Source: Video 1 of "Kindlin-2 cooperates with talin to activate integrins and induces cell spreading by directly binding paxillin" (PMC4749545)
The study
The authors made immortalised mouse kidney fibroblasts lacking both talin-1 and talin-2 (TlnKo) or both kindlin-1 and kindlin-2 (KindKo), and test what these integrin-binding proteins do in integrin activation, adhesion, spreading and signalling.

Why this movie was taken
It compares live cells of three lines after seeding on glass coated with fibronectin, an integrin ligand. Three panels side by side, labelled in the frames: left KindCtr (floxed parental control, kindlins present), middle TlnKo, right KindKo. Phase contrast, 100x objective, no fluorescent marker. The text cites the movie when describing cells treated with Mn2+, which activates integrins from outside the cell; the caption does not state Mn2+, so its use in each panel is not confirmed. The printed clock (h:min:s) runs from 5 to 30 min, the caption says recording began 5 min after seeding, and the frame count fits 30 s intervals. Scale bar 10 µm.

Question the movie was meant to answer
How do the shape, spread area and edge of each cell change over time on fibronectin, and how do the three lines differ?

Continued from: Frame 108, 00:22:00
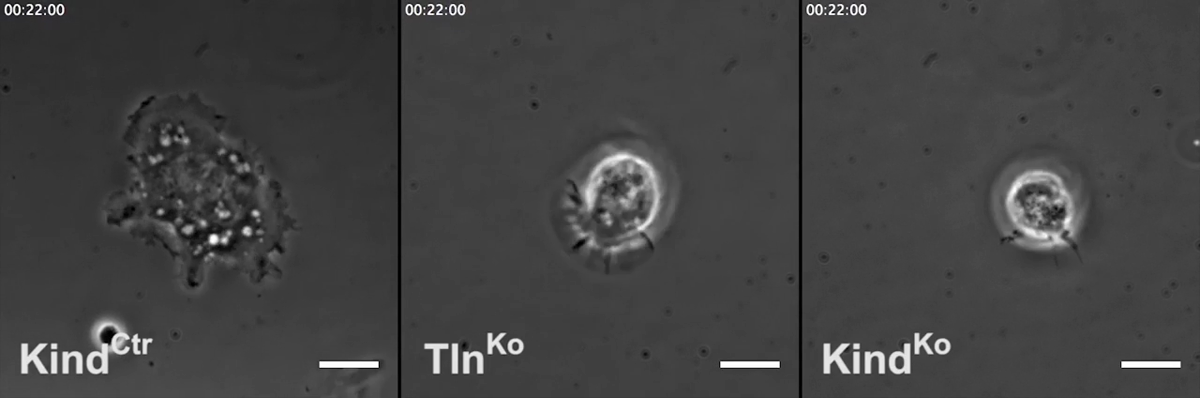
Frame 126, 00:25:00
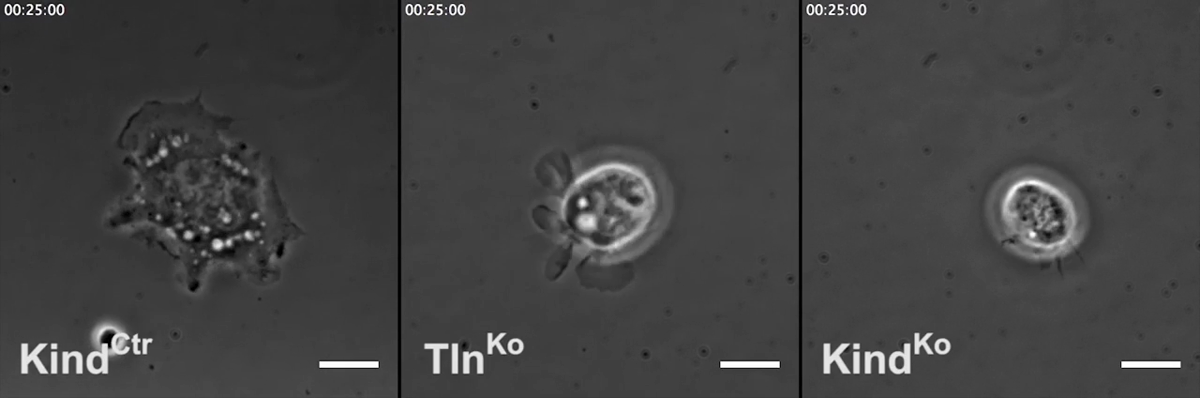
The TlnKo cell completes a lamella cycle: it builds a sheet, then fails to hold it together. By 23:00-23:30 the skirt widens to about 6-7 µm with a smooth, ribbed arc, and the body's bright rim softens, perhaps as it briefly flattens. At 24:00 dark folds split the lower-left sheet. By 24:30 much of it is crumpled or withdrawn, and by 25:00 four separate flaps, about 5-6 µm long, surround a round, tall body. Actin-driven extension therefore works without talin, but contraction probably wins where integrins are poorly coupled to actin. The lowest flap's edge hardly moves during the collapse, so some patches may still grip fibronectin.

The KindKo cell withdraws most of its strand, keeping only fine spikes of 2-4 µm beneath an oval, bright-rimmed body, and makes no new sheet.

The control cell opens a clearer, smoother top lamella as granules line up behind it, and its right corner sharpens outward by roughly 2 µm, consistent with protrusion held by adhesions.

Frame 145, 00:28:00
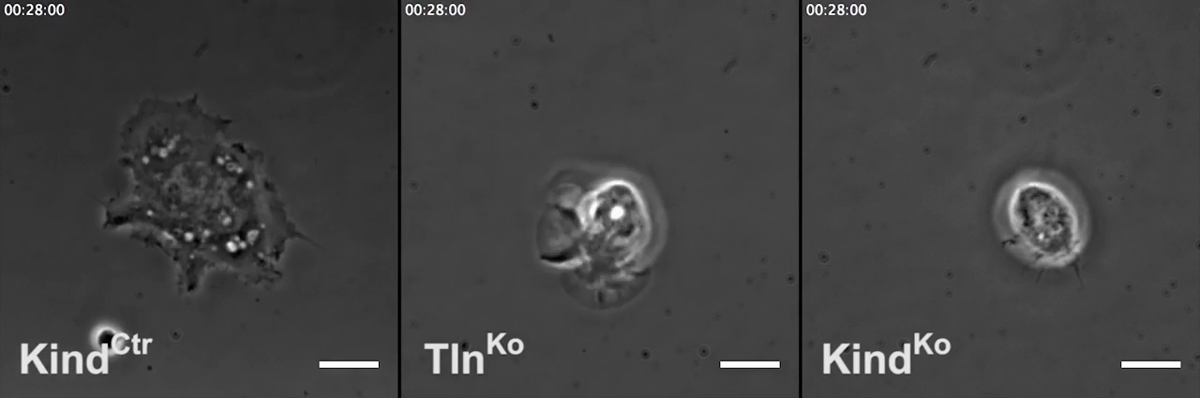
The TlnKo cell starts another round of lamella building, and one patch outlasts the collapse around it. Its left-hand flaps fold into dark blades at 25:30 and crumple by 26:00, yet the lowest sheet persists, advances about 2-3 µm by 27:00 and then holds. A new ribbed sheet forms beside it, reaches about 7 µm by 27:30, and already has dark, folded edges by 28:00. Blurred fingers at the upper left at 27:00 are gone 30 s later and were probably raised off the glass. The body narrows from about 15 to 11 µm, perhaps as material moves into the sheets. This strengthens the case for local grip without talin, probably too weak to stop neighbouring folds peeling back.

The KindKo cell makes a second lamella and loses it again. At 26:00 a flat, phase-dark sheet about 5-6 µm wide reaches some 4 µm beyond the lower edge of the body, where only fine spikes and a tiny web stood before. By 27:00 it has shrunk to a patch of 3-4 µm beside a broad-based spike, and by 28:00 mainly spikes remain. So the cell can still build a sheet without kindlin, but this one stays small and lasts under two minutes, and the tall oval body does not flatten.

The control cell keeps its corners and area while its top margin turns jagged. A fine process extends its right corner by roughly 2 µm, perhaps a filopodium.

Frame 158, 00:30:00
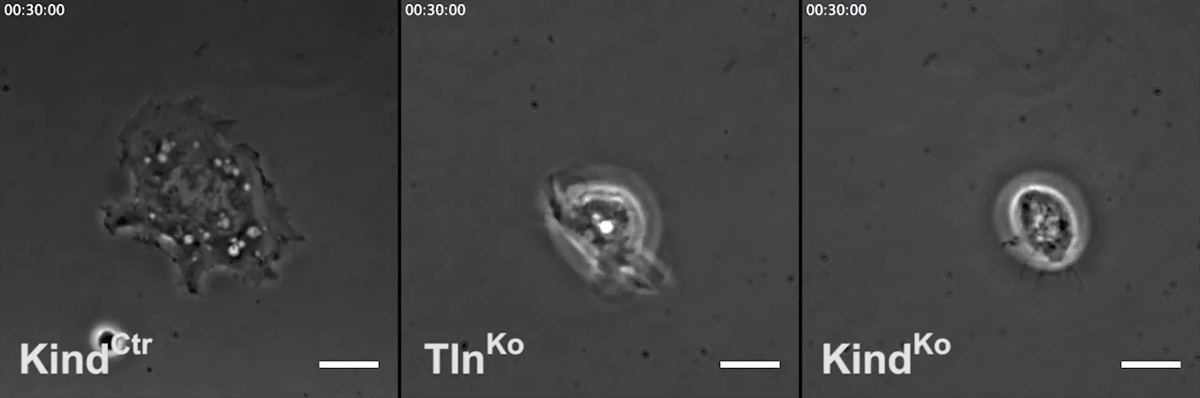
The TlnKo cell fails to keep even its most durable sheet, so protrusion works without talin but stabilisation does not. By 28:30 the lowest sheet has broadened to about 17 µm with dark radial folds. By 29:00 its margins curl up, and by 29:30 it is crumpled. Meanwhile the left flank builds a new fan, which folds into a dark blade by 30:00. The local grip I inferred was therefore temporary. A nearly straight edge now joins the two folded regions, fitting tension between two sites that briefly resist, though neither is proven attached.

The KindKo cell keeps probing with fine spikes. One below the body is at least 5 µm long at 29:00 and only a stub at 30:00, while others on either side of it and the branched structure at its flank remain beside the oval, tall body. It makes no clear new sheet in this interval, so its protrusion is smaller and less frequent than the TlnKo cell's, perhaps reflecting less signalling to Rac and Arp2/3.

The control cell withdraws its fine right process but holds its corners, ending as the only flat, stably spread cell. One cell per line cannot establish how typical this is.

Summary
Integrins bind fibronectin, talin links them to actin, and kindlin supports activation and signalling, so actin-driven protrusion can become held spread area. The control cell does this. It already covers about 25 by 30 µm at 5 min and about 35 by 34 µm at 30 min. Its footprint grows by roughly a third, more than half of that by 8 min, and the rest too slowly to stand out between steps. Ruffles turn over while its lower spike stays within about 1 µm from 7 min.

The TlnKo cell starts to spread but does not hold what it builds. From 6 to 7 min a ribbed, nearly circular skirt widens around it from about 21-25 to 27 µm; it lasts until 11 min, then withdraws to about 19-20 µm by 12-13 min, leaving what are probably retraction fibres on the vacated ground. The cell blebs or ruffles at 14-18 min, then makes ribbed fans and skirts from 20:30 that repeatedly fold and crumple through 30 min.

The KindKo cell stays tall. It makes short spikes and lobes, a local sheet at 17-20 min that narrows to a strand by 21 min, a smaller sheet at 26 min that is nearly gone by 28 min, and fine spikes.

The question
The movie answers partly. The contrast between these three cells is clear: only the control is flat, angular and stably spread at the end. TlnKo spreads evenly, retracts, and then cycles through broad, unstable fans; KindKo makes only two small, short-lived sheets in 25 min. This fits talin stabilising lamellae and kindlin promoting protrusion, but it does not show those mechanisms. In other work, talin mutants that couple poorly to actin allow isotropic spreading without stress fibres or focal adhesions (PMC10198623), which resembles the TlnKo skirt, though this cell lacks talin altogether. Focus shifts and halos make the exact width of the early skirt uncertain and could have hidden low KindKo sheets before 15 min; the KindKo panel updates every 60 s, so brief protrusions could also be missed. One cell per line, invisible adhesions and unconfirmed Mn2+ prevent general conclusions.

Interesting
1. The TlnKo cell changes from an even skirt at 7-11 min to one-sided fans from 20:30. Protrusion may become polarised without talin, or local grip may bias it. Confidence is moderate for the change and low for the cause. Imaging Rac activity and actin together, with TIRF or interference reflection to show contact, would test this.

2. The KindKo body moves about 6 µm between 15 and 30 min, yet a dark branched structure at its flank moves only about 1 µm, and it stands where a blurred wisp lay from 7 min. It may be a kindlin-independent tether, or debris on the glass beside the cell. Confidence is moderate for the motion and low for adhesion. A membrane label would show whether it belongs to the cell; gentle flow, with and without integrin-blocking antibody, would then test the tether.

3. The control's concave edge persists between lasting corners, suggesting contractile tension between adhesions. Confidence is moderate. Paxillin imaging with traction-force microscopy, plus laser cutting or blebbistatin, should show whether the arc carries load and relaxes.

